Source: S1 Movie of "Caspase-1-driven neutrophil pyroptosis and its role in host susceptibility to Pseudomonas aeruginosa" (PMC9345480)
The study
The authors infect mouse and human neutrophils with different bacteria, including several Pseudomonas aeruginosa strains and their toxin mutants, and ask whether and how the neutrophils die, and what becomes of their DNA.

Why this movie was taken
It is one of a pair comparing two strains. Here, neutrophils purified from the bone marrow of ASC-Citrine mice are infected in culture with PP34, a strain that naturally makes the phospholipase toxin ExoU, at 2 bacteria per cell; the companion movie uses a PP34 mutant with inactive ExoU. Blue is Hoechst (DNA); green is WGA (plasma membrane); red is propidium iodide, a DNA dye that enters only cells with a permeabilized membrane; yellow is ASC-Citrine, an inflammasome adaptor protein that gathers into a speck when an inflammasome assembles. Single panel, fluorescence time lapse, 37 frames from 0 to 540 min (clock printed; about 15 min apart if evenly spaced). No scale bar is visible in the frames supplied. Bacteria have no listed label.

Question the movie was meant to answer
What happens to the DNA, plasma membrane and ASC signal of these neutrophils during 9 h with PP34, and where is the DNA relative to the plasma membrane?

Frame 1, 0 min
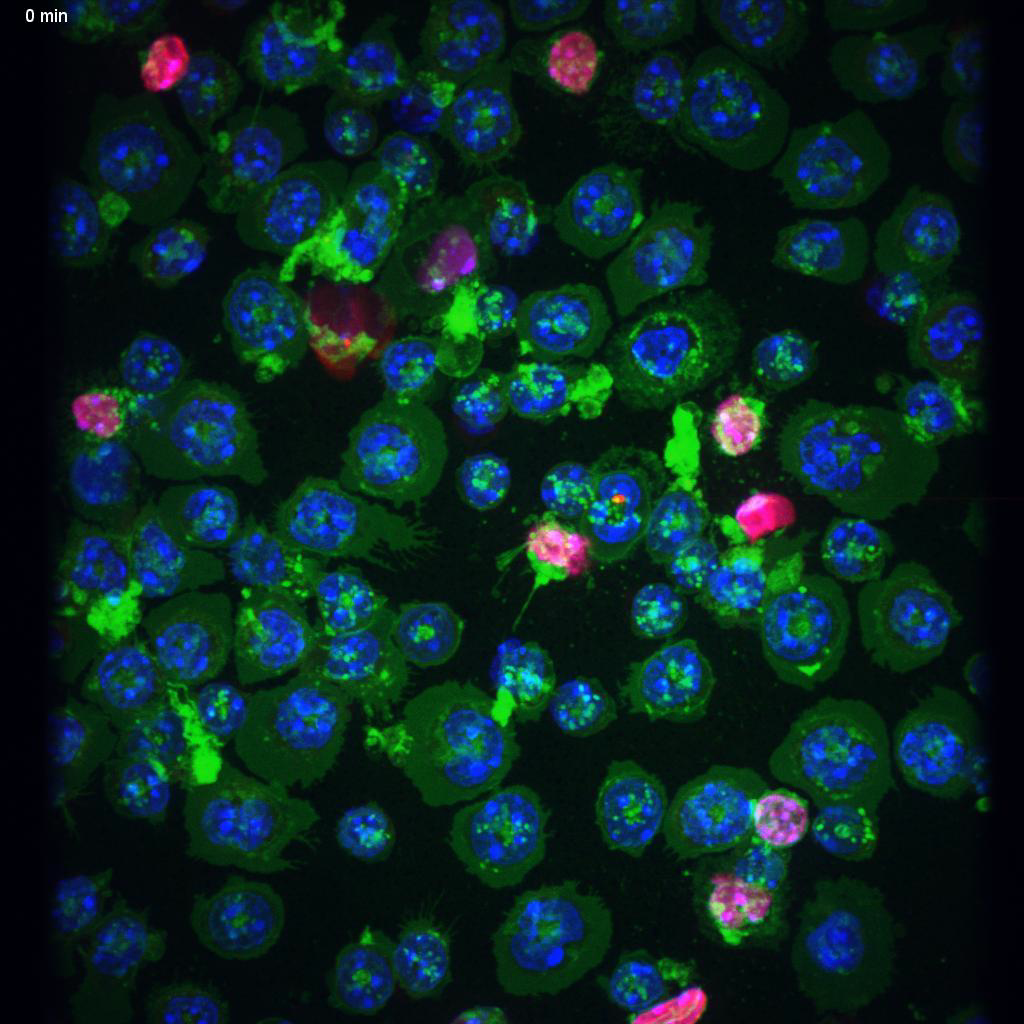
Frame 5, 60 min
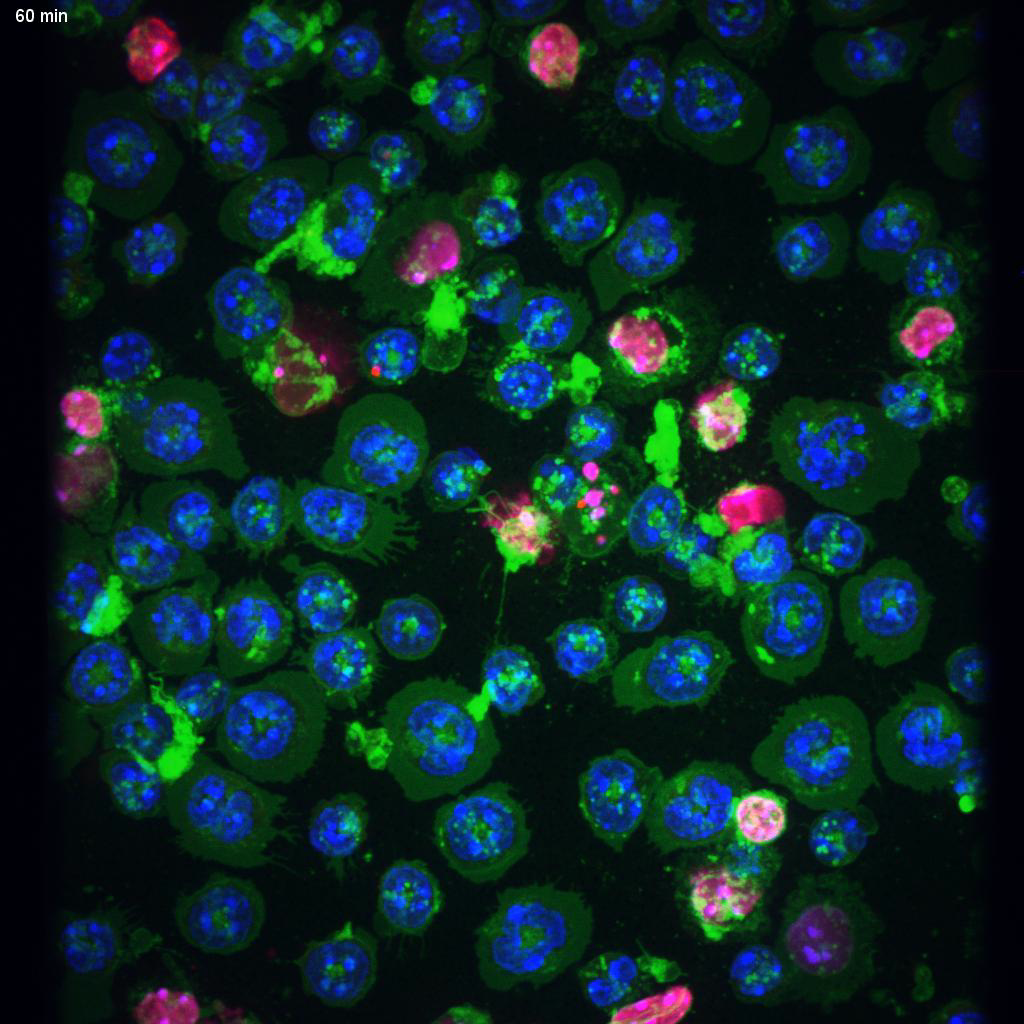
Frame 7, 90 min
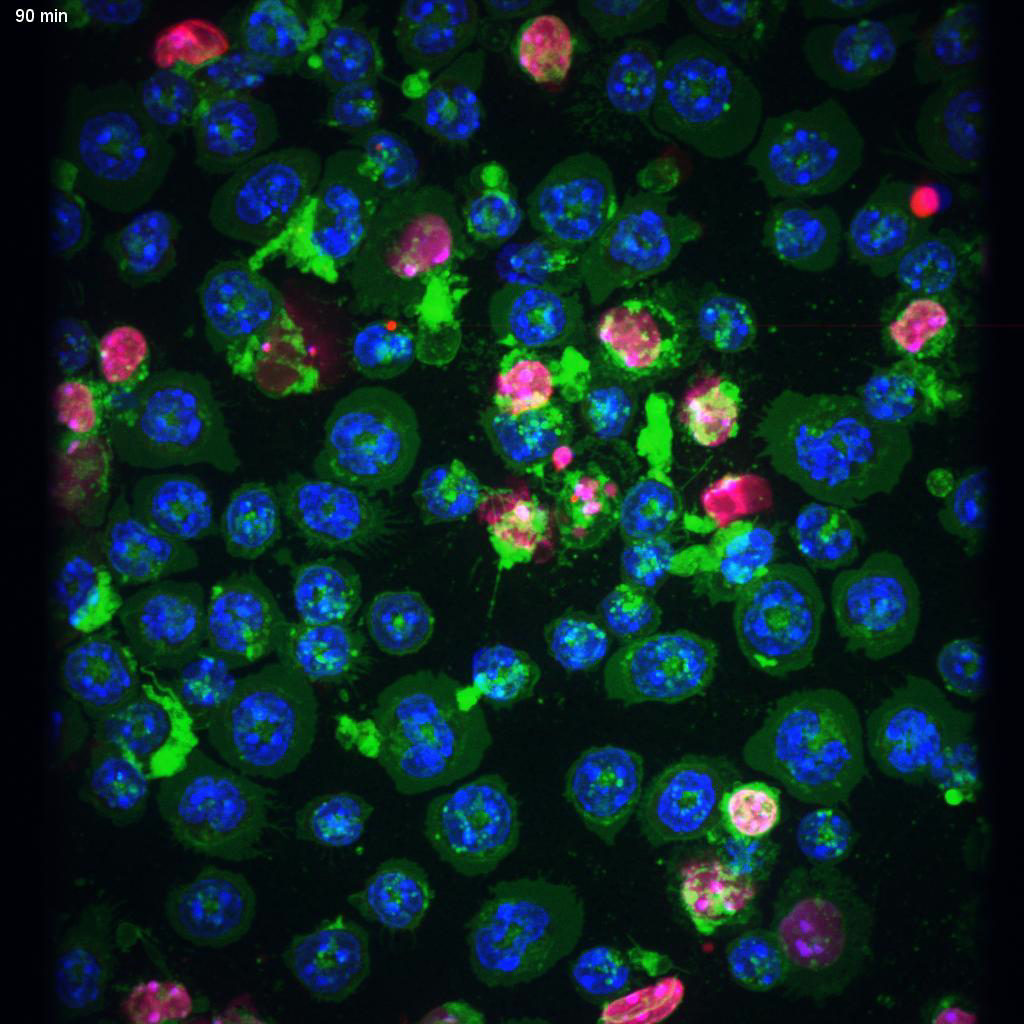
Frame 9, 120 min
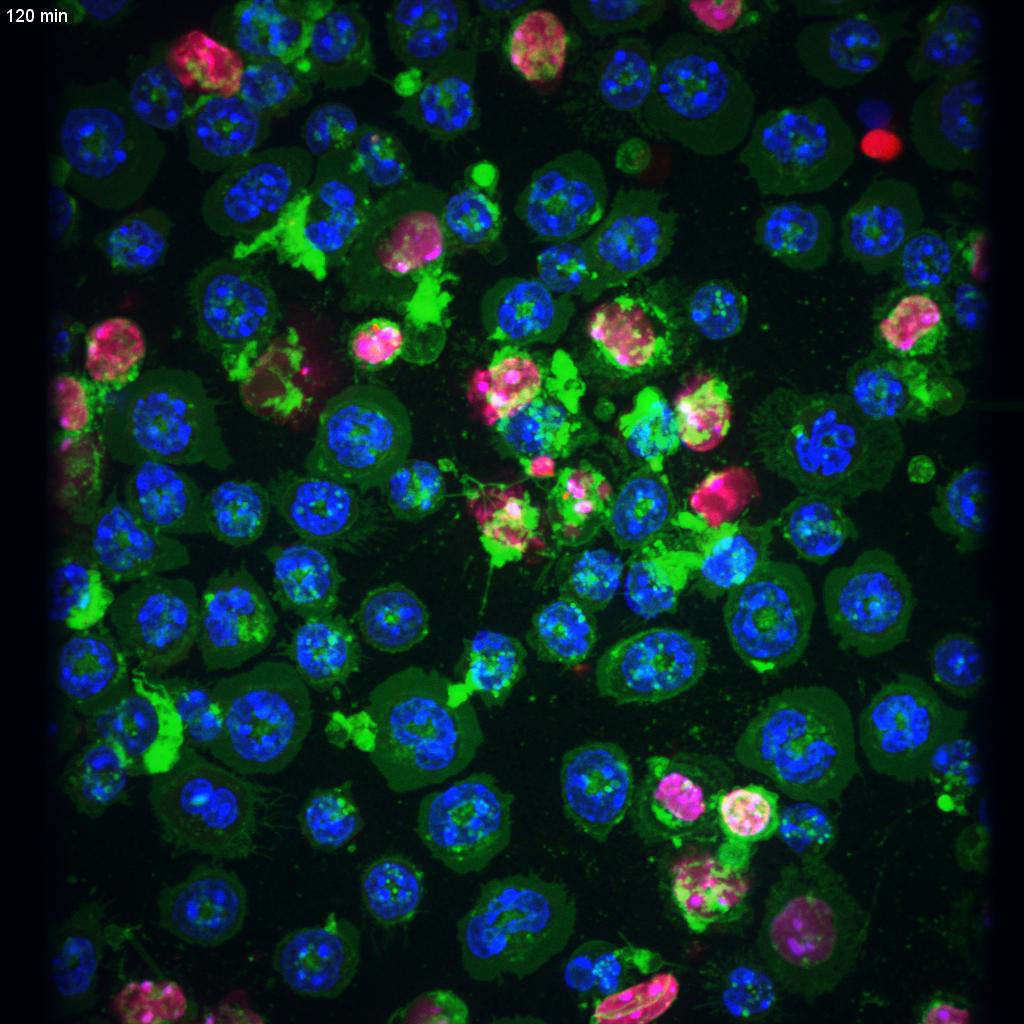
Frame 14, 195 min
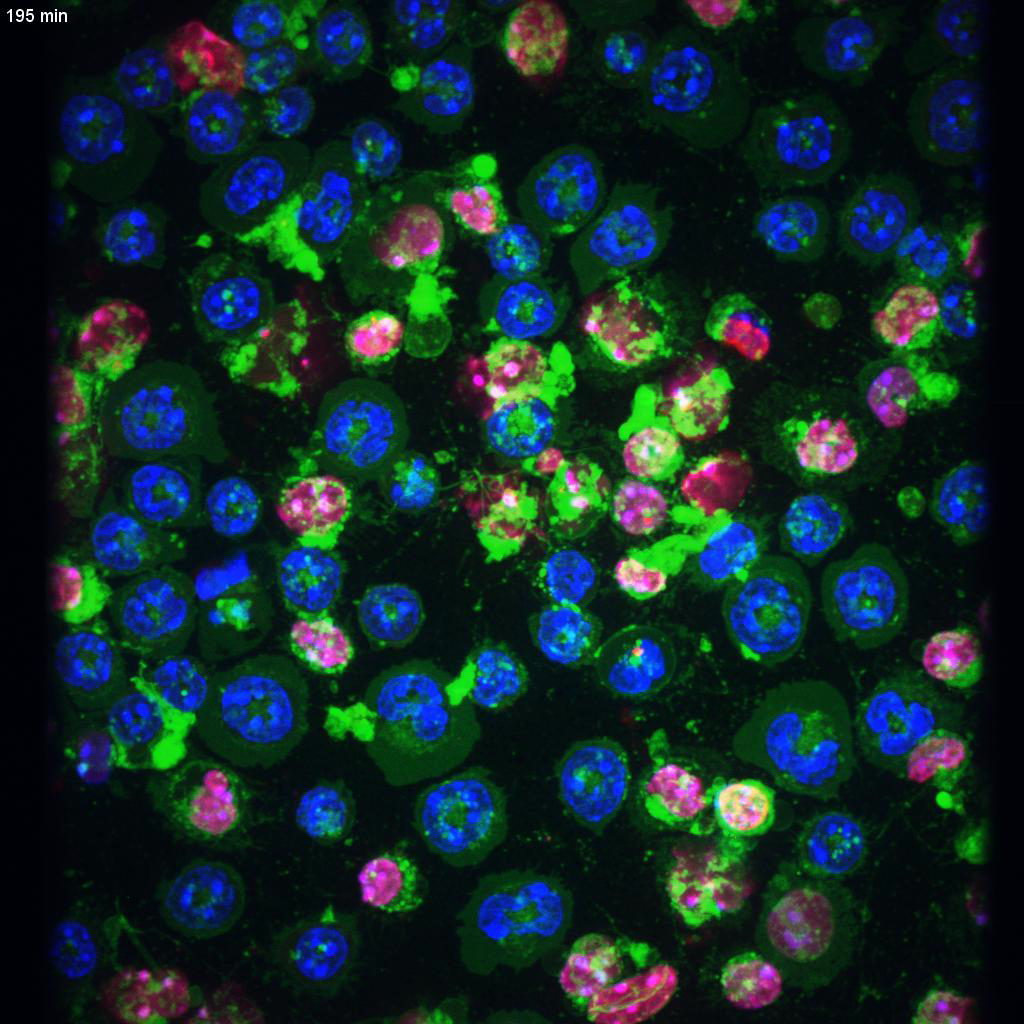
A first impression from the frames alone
A single compact bright spot repeatedly appears in or on a neutrophil shortly before that cell dies. Seen: one compact orange-to-magenta spot sits on a nucleus or cell edge while the nucleus still excludes propidium iodide. In each of these cells the nucleus fragments or takes up dye roughly 15-60 min after the spot is first noticed, except that the first spot is already present at 0 min. The notes treat each spot separately as swallowed DNA, but the repeated order was not considered as a whole. Inference: a spot may mark a lethal event, such as uptake of a dead bacterium or corpse fragment, a local bacterial attachment site, extruded chromatin, or a rare ASC speck whose colour is distorted by overlap with DNA dye or by channel offset. Almost all cells die eventually and spotted cells were picked by eye, so the association could be chance.

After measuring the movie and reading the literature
Bright red specks precede neutrophil membrane failure
In one film of mouse neutrophils infected with a toxin-making Pseudomonas strain, all 7 of 7 tracked, dye-excluding cells that showed a small bright red particle let in the death dye 15-75 minutes later, sooner than spot-free neighbours, but what the particle is and whether it causes death is untested.

The tests that would decide identity and cause (labelled bacteria, z-stacks, separate channels, a matched ExoU-inactive comparison) cannot be run on these files. What can be tested is order and timing.

The order holds. Six named neutrophils each carry a compact, very bright red spot while the nucleus excludes propidium iodide, then take up dye or fragment. Detecting spots without using fate gave seven tracked cells, the six and one more, and 7 of 7 became PI-positive 15-75 min later. Since 82 of 124 tracks convert anyway, the stronger evidence is timing: 6 of 7 within 60 min against 1.8 expected (P=0.0006), hazard ratio 5.5 (2.2-11.9). Against it, there is no significant excess at 15 or 30 min, the ratio falls to 2.5 at the loosest threshold, the window was chosen afterwards, and only 7 of 82 conversions had a spot. It is one field of one movie.

It does not repeat in the companion ExoU-inactive movie: 2 of 7 red-spot cells converted, hazard ratio 0.7 (0.1-2.4), and 0 of 4 after I set three aside. Those four cells have rods beside them, not clearly inside, so this neither shows nor excludes a role for ExoU. The same detector does find a known marker there: 34 yellow ASC-speck cells, 25 followed to PI entry, hazard ratio about 35.

The spot is not early leakage, as nuclear red is at background when it appears. Its identity is open. Two spots clearly off the nucleus have little Hoechst, unlike PI-positive nuclei and fragments, and most lack the matched green of a yellow Citrine speck. Against a simple reading, several spots have blue above their surround and two cells have green above it, perhaps from overlap, and the two movies are coloured differently, so chromatin or a red-rendered ASC speck is not excluded. I favour (about 40%) a captured PI-positive bacterium or remnant, because the companion movie has free red rods of bacterial shape and similar hue, one rounding to the spots' size. Free rods are rare in the main movie, and the spots produce its only red row streaks, which also fits debris.

The source text passages and Fig 3 that I read do not mention or plot these particles; Fig 3C is the only figure whose legend shows this movie. The nearest opened paper, PMC6586356, already shows macrophages with intracellular Pseudomonas lysing while uninfected neighbours do not. What is left as new is the timing of an unidentified particle in seven neutrophils.

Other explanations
(1) ASC-Citrine speck displayed red or scaled differently (about 20%). For: timing resembles S2 specks, compact, persistent; PI+ nuclei have different hues in S1 and S2 so absence of yellow is weak evidence; green exceeds the surround in two cells. Against: most spots show no matched green, most are larger than three of four measured S2 specks, two objects in one cell. (2) Bright fluorescent debris or dye aggregate, possibly phototoxic (about 20%). For: streaks only at spot rows. Against: rod-shaped objects of the same hue in S2. (3) Swallowed or extruded host chromatin (about 12%). For: several spots have raised blue. Against: the two off-nucleus spots have blue 28-38 while PI+ nuclei and fragments have 79-137; in track 50 the red spot stays distinct from magenta fragments. (4) Chance in a population where 66% of tracks convert (about 8%): n=7, one field, post hoc 60-min window.

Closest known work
Nearest: PMC6586356 (opened, passages): time-lapse of GFP P. aeruginosa in J774 macrophages; infected cells lyse from 1.5-2 h, dependent on T3SS/ExoS, with no lysis of uninfected cells in the same field. Same: bacterium-bearing phagocytes die before neighbours. Differs: macrophages, PAO1/ExoS, labelled live bacteria, gentamicin. Left as new: only the timing of an unidentified red particle in 7 neutrophils under an ExoU+ strain. PMC11984736 (opened, passages): ExoS and neutrophil membrane rupture; no such marker in the passages read. PMC9345480 (source, opened). PMC4337318 (PI staining of P. aeruginosa) and PMC1716176 (neutrophils engulfing debris): abstracts only.

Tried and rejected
First detector run returned nothing, redone. Early PI leak: rejected, nuclear red at background at first sighting. Drift/noise: frames aligned, spots far above background and, in six of seven cells, seen in two or more frames. Yellow specks in S1: 0 found by the test that finds 34 in S2, but display scaling differs. Selection by eye: replaced by fate-blind detection, still 7/7. Spots on nuclei without a usable track (orphans) were excluded; many coordinates recur at fixed places like corpse material, but I did not check each one, so missed spotted survivors are possible.

